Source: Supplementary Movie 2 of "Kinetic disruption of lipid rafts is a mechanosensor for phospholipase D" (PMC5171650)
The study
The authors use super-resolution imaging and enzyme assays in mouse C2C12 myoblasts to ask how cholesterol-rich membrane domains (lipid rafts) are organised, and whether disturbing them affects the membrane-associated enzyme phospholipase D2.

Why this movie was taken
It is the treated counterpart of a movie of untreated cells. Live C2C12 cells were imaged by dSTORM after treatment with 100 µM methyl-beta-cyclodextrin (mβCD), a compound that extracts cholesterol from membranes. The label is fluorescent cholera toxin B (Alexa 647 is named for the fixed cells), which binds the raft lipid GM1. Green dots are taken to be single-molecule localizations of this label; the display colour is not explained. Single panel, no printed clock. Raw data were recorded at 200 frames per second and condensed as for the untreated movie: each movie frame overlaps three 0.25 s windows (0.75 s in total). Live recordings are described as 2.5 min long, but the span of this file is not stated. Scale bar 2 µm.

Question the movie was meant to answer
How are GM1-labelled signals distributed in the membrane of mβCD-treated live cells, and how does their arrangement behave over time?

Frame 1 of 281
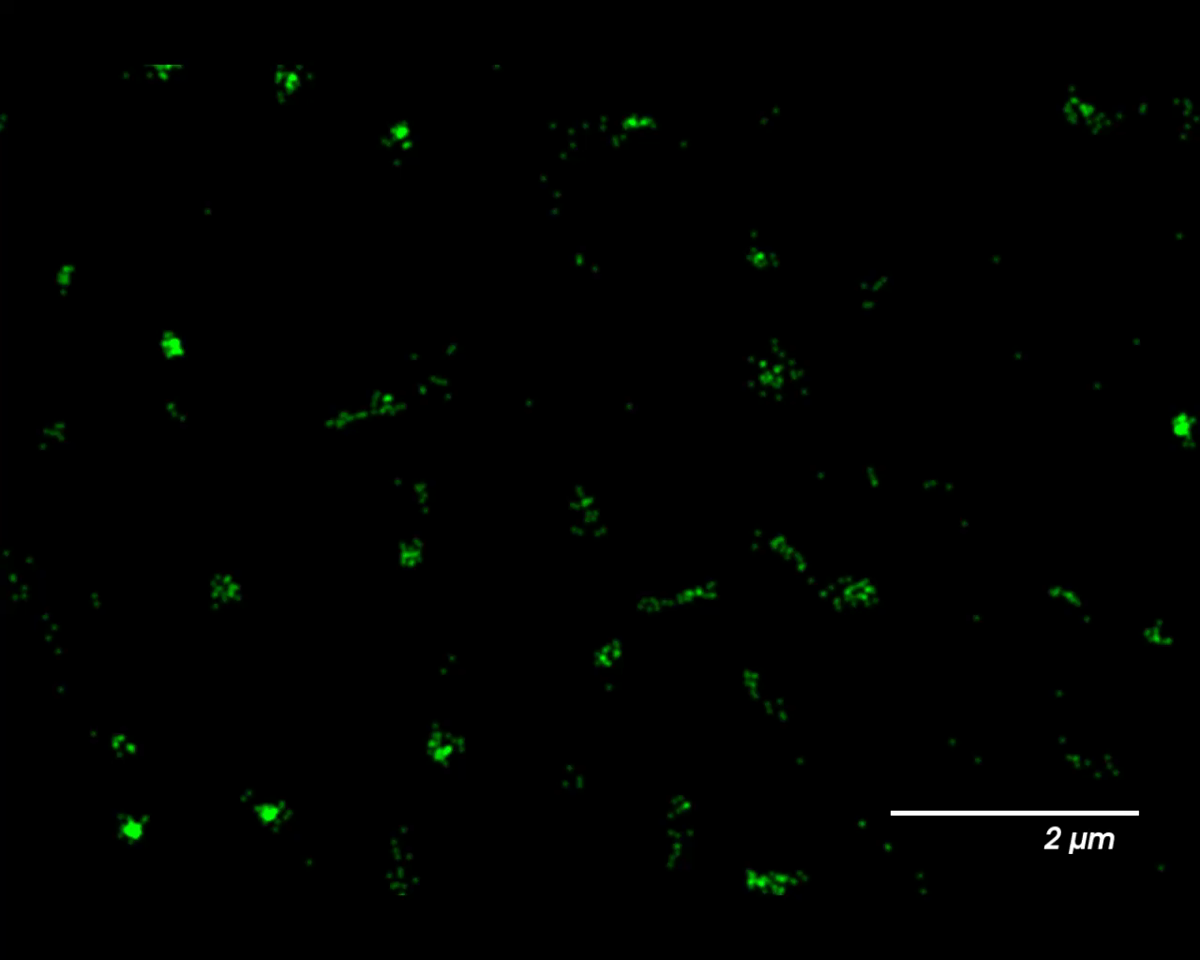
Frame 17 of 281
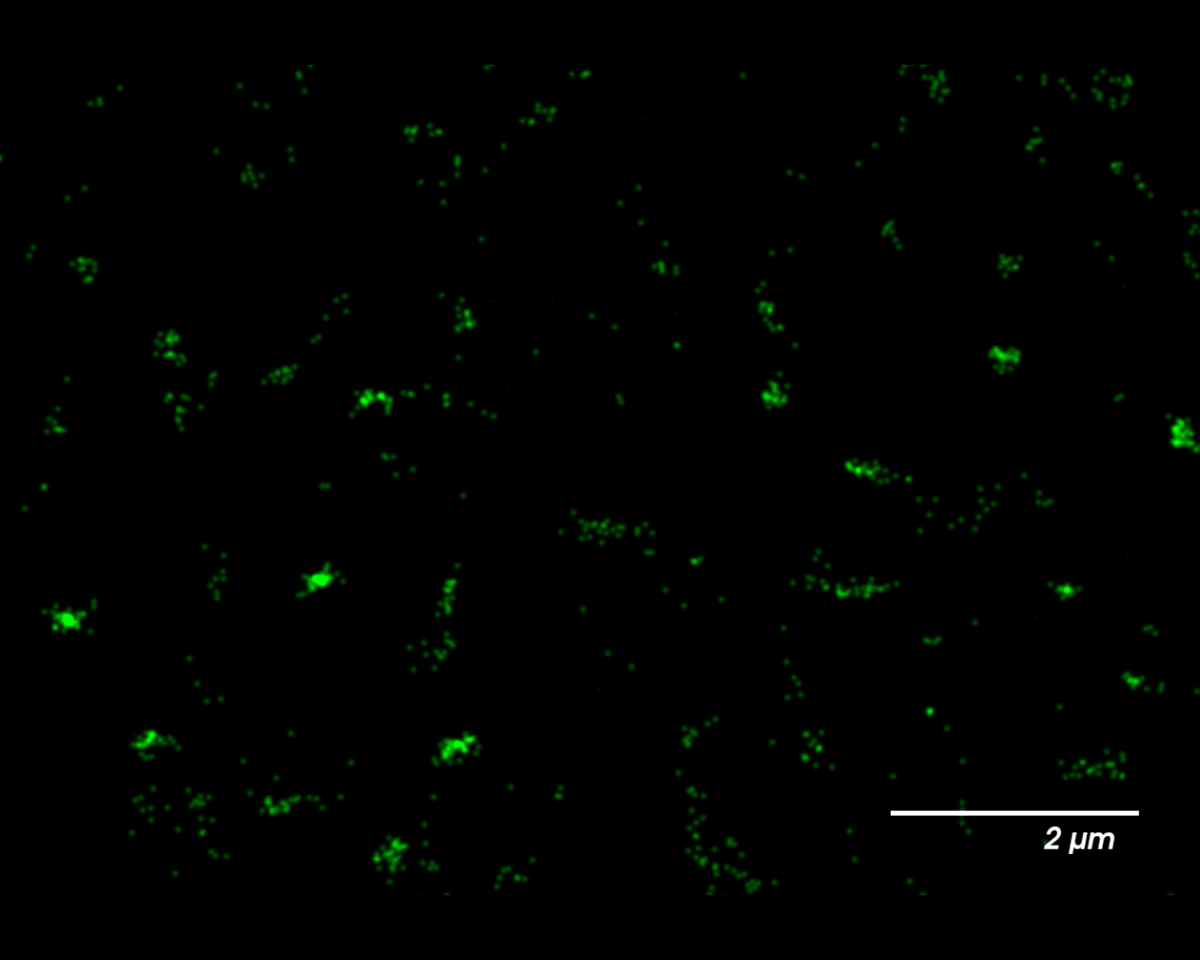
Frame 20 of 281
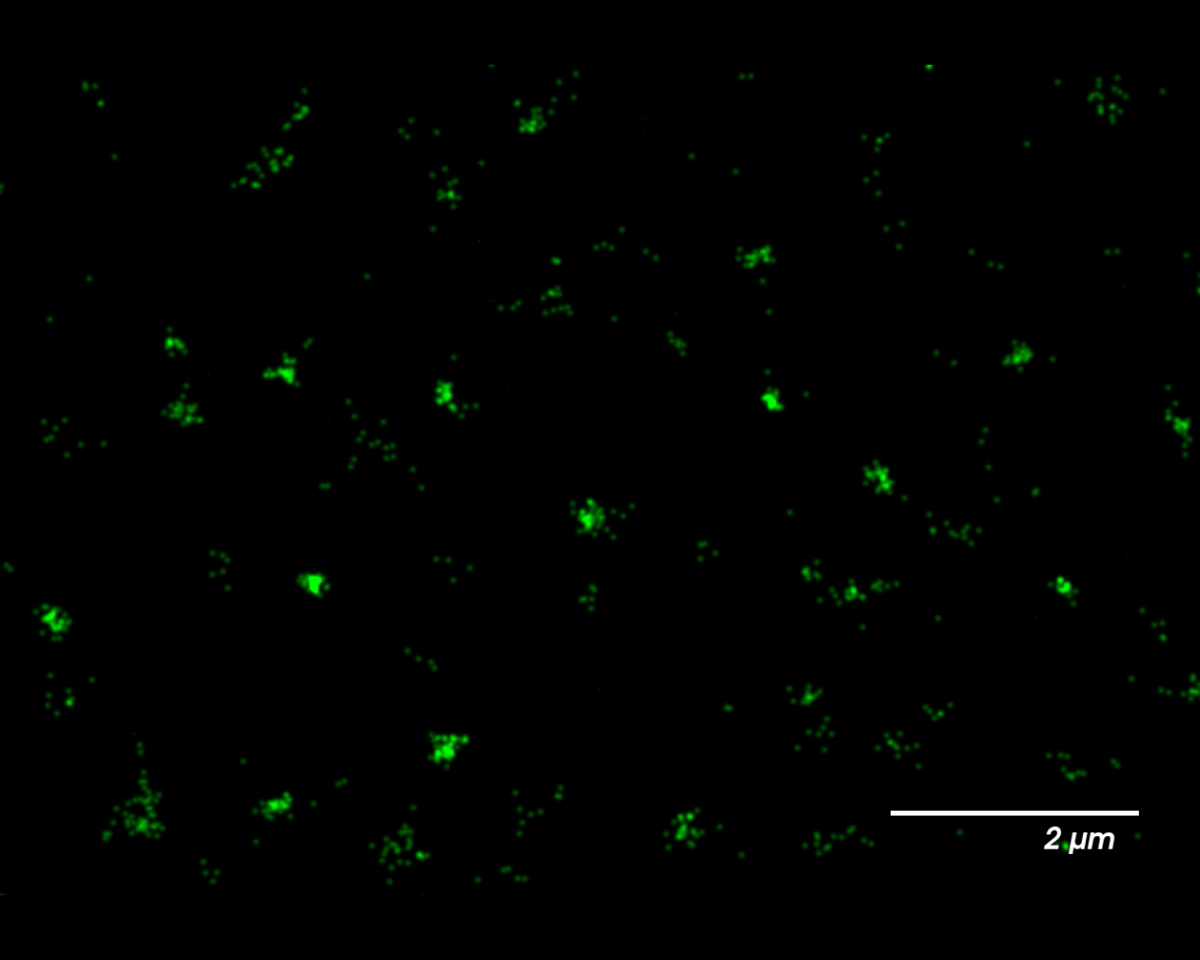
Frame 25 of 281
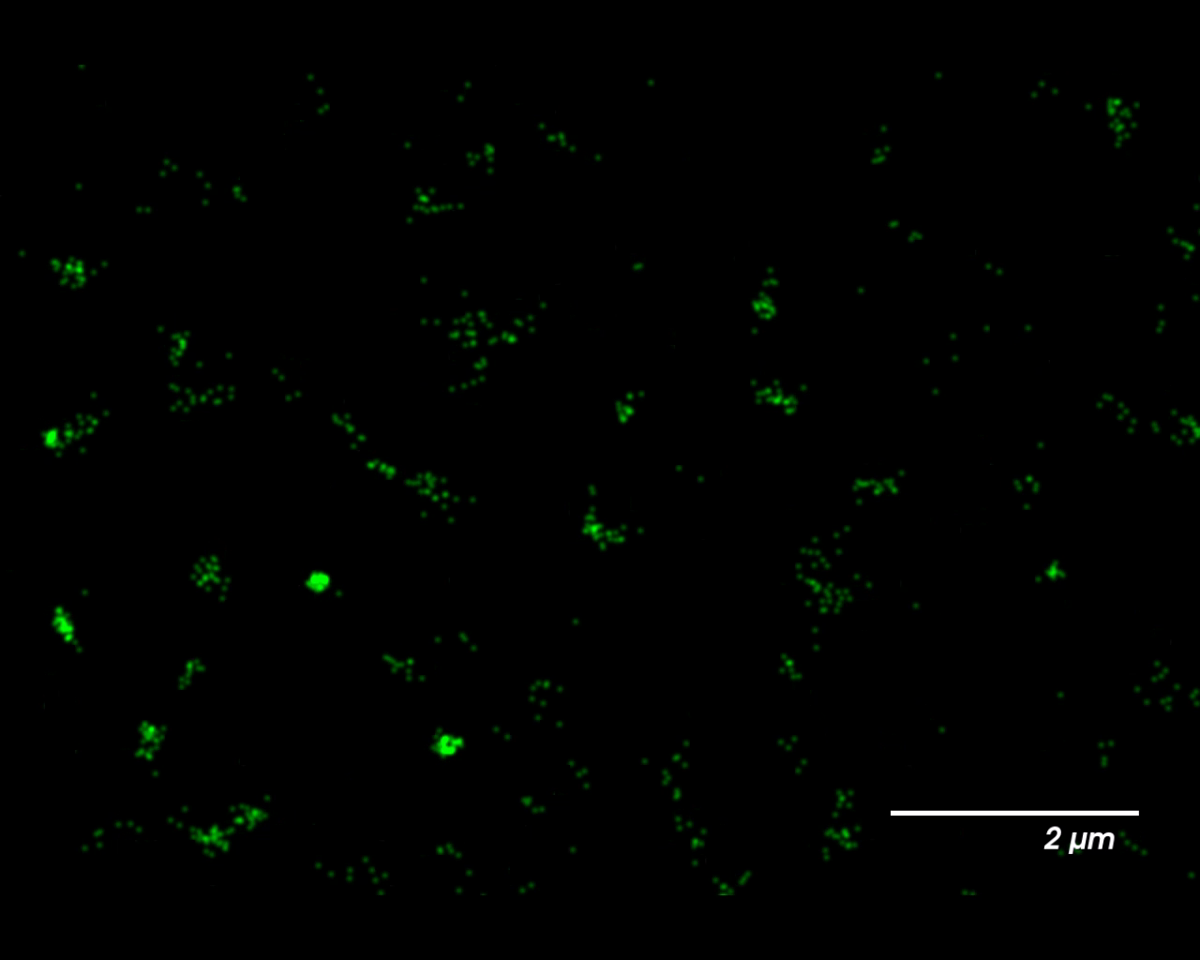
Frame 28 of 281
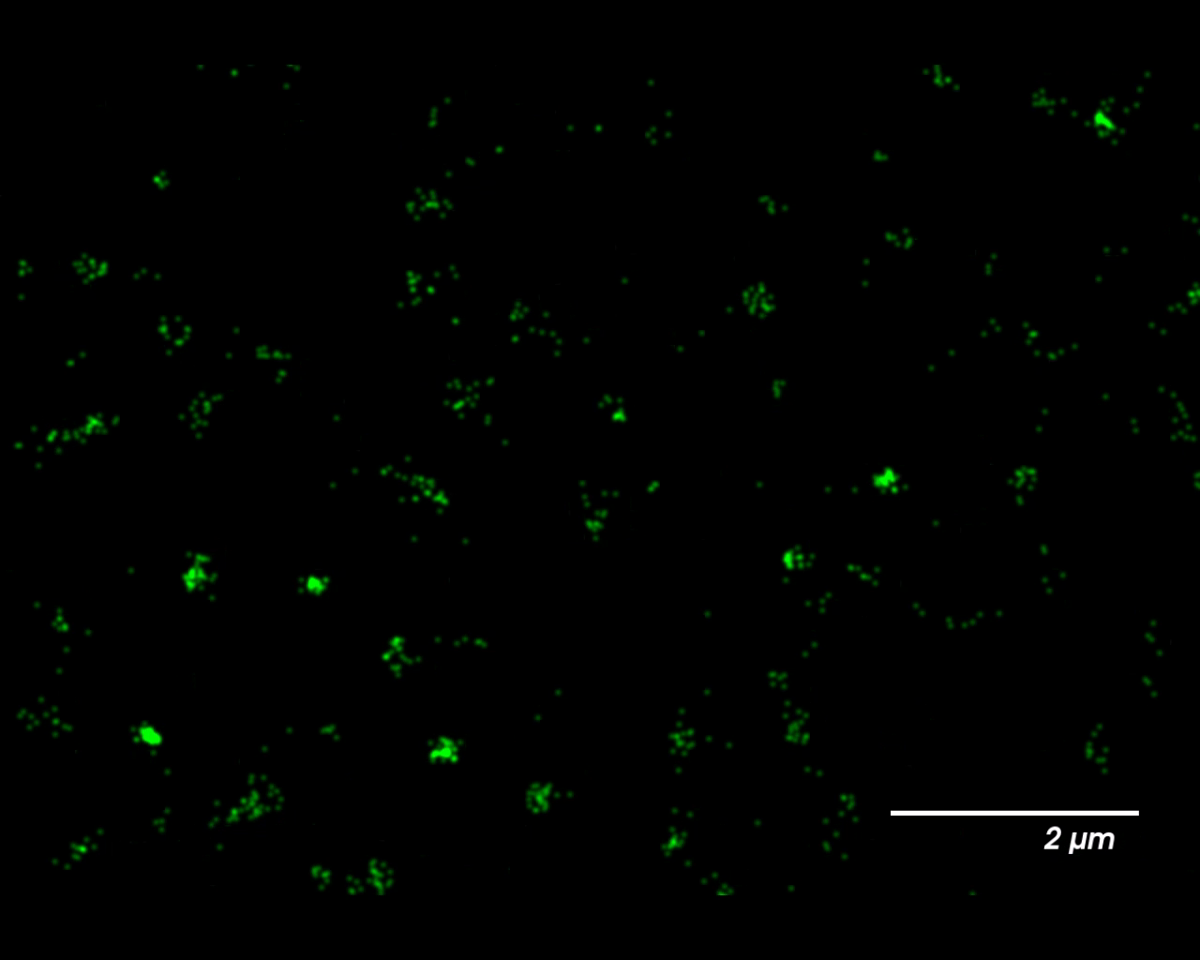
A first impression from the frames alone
An overlooked site recaptures GM1 label from the start almost to the end. Seen: a group recurs within about 0.2-0.3 µm of one place. It is a loose patch in frames 1 and 25, a dense spot in frames 28, 32, 40, 48, 120 and 128, and a patch in frames 64, 72, 136, 159 and 219. A few localizations mark it in frames 255-256, and a small cluster in frame 271. It is missing or displaced in frames 88, 96, 148, 175, 191 and 239. My notes described it only as a series of separate events, and the summary's three lasting places omit it. Inference: a membrane feature that outlasts any single toxin visit survives mβCD. Candidates are a pit, a caveola, an actin-linked patch or local topography. A single surviving toxin that wanders and returns is less likely but possible.

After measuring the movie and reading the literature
One GM1 spot keeps relighting after cholesterol extraction
In one cell treated to remove cholesterol, a spot about half a micrometre across keeps lighting up with toxin-labelled GM1 lipid from start almost to end, more than random placement gives, but whether new label arrives there or old label relights is unknown, and an untreated cell shows more such spots.

What is not shown comes first. The idea that this site recaptures toxin cannot be decided here, and two tests lean against it. None of seven later arrivals had label in the surrounding ring in the preceding image, where 1.6 were expected. Taken alone, the later part of the movie (occupancy 0.41) does not exceed what slow tracks with bridged gaps produce somewhere in a shuffled field (0.41-0.52). Ring label in the same image as arrival (4 of 7, expected 1.6) is only suggestive.

The observation itself holds. The file has 99 distinct images. In a disc of 0.25 µm radius at the reported place, at least three localizations are present in 56-59% of them, against a field median of 7%. The named filled and empty frames check out. An almost unbroken stay to frame 83 is followed by seven briefer visits ending at frame 273, with centres scattered by about 70 nm. Whole-movie occupancy of 0.586 exceeds the highest value anywhere in all 60 gap-closed track shuffles (0.50). Drift, fixed camera pattern and repeated frames do not explain it. Falling occupancy partly follows label loss, as enrichment stays at 4- to 6-fold.

The site is one of six local maxima above the strictest null in this treated movie; the untreated movie has 13 and reaches 93% occupancy. This is one cell per condition. The authors already name such places "hubs" in untreated cells. After mβCD they report near-complete mixing and localized domains only "rarely", and their Fig. 2c retains a few large rafts. A few surviving hubs therefore fit "rarely", though "randomly dispersed" is too strong for this field.

What keeps the place lit is untested. A fixed confinement site outlasting single toxins is my best reading at about 0.5, because several tracks overlap there early and the position is stable. A resident, multiply labelled toxin complex that darkens and relights is nearly as likely, at about 0.43. Nothing in the movie identifies a pit, caveola, actin patch or fold. Published work offers analogies only: CTxB confined by actin- and ATP-dependent processes rather than caveolae, corrals persisting under cholesterol depletion for another molecule, and folds mimicking trapping. The source paper's latrunculin result does not test hubs.

The deciding experiment is single-dye toxin tracked at the raw 200 fps, with a cholesterol readout and an actin, clathrin or caveolin label in the same cell. What remains new is small: statistics for one residual hub in one treated cell, a new case of a known kind.

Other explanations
1) One or a few long-resident, multiply labelled or crosslinked toxin complexes that blink and wander (about 0.43). For: label mostly appears in place (0 of 7 arrivals preceded by ring label) and late recurrence is no more than slow, gap-closed tracks give; slow confined CTxB is known. Against: overlapping early tracks and changes between dense and diffuse states; neither is decisive, since tracks are linked from rendered dots. A stuck complex and a trap holding it would look alike.
2) Chance overlap of unrelated passers-by (about 0.05). Against: 0.586 vs at most 0.50 in shuffles. The late visits alone could be chance.
3) Instrument artefact (about 0.02). Against: drift, fixed-pattern and repeat checks. The authors' own drift correction is stated.
4) Identity as pit, caveola, actin-linked patch or fold: untested. Folds can mimic trapping. CTxB diffusion elsewhere depends on actin and ATP but not caveolae. In the source paper latrunculin-A did not change PLD2-CTxB proximity (Supplementary Fig. 5, HEK cells), which gives no support to an actin scaffold but does not test hubs.

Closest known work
Nearest: PMC5171650, the source paper (opened). Same: recurring GM1 hubs by live dSTORM in C2C12. Different: shown for untreated cells, "rarely" after mβCD. Left as new: only the occupancy statistics of one residual site (and a count of 6 such maxima) in one treated movie.
PMC3325267 (opened): CTxB slow, confined by actin- and ATP-dependent processes, not caveolae; cites mβCD slowing CTxB. FRAP, no single recurring site.
PMC5057110 (opened): CD93 corrals; cholesterol depletion increases the corralled fraction, leaves corral size, and halves cage lifetime. A protein, no site-recurrence map in the passages read.
PMC6325064 (opened): topography mimics trapping; simulation.
PMC8402489 (opened): review of CTxB and curvature, pits, caveolae; no such site in the passages read.
PMC12597221 (opened): lipid compartments of 100-110 nm lasting 8-10 ms; much smaller and shorter.
PMC6086833 (not opened, search abstract): cholesterol tunes nAChR confinement and nanoclusters in live STORM.

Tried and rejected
Fixed pattern, drift and repeated frames as the cause. Two sub-sites: BIC prefers one. Visit number as evidence: 8 is at the 86th percentile. Late-only occupancy as independent proof: dropped, 0.41 against gap-closed maxima of 0.41-0.52. Visible inflow before a visit: 0 of 7, expected 1.6; same-image ring label 4 of 7, expected 1.6, suggestive only. A treatment effect from 13 vs 6 sites: one cell each, so not claimed. Early-late Spearman (0.41 treated, 0.54 control) is real but does not separate structure from resident label. A check, a first version of the shuffle, returned no output and was replaced by checks.

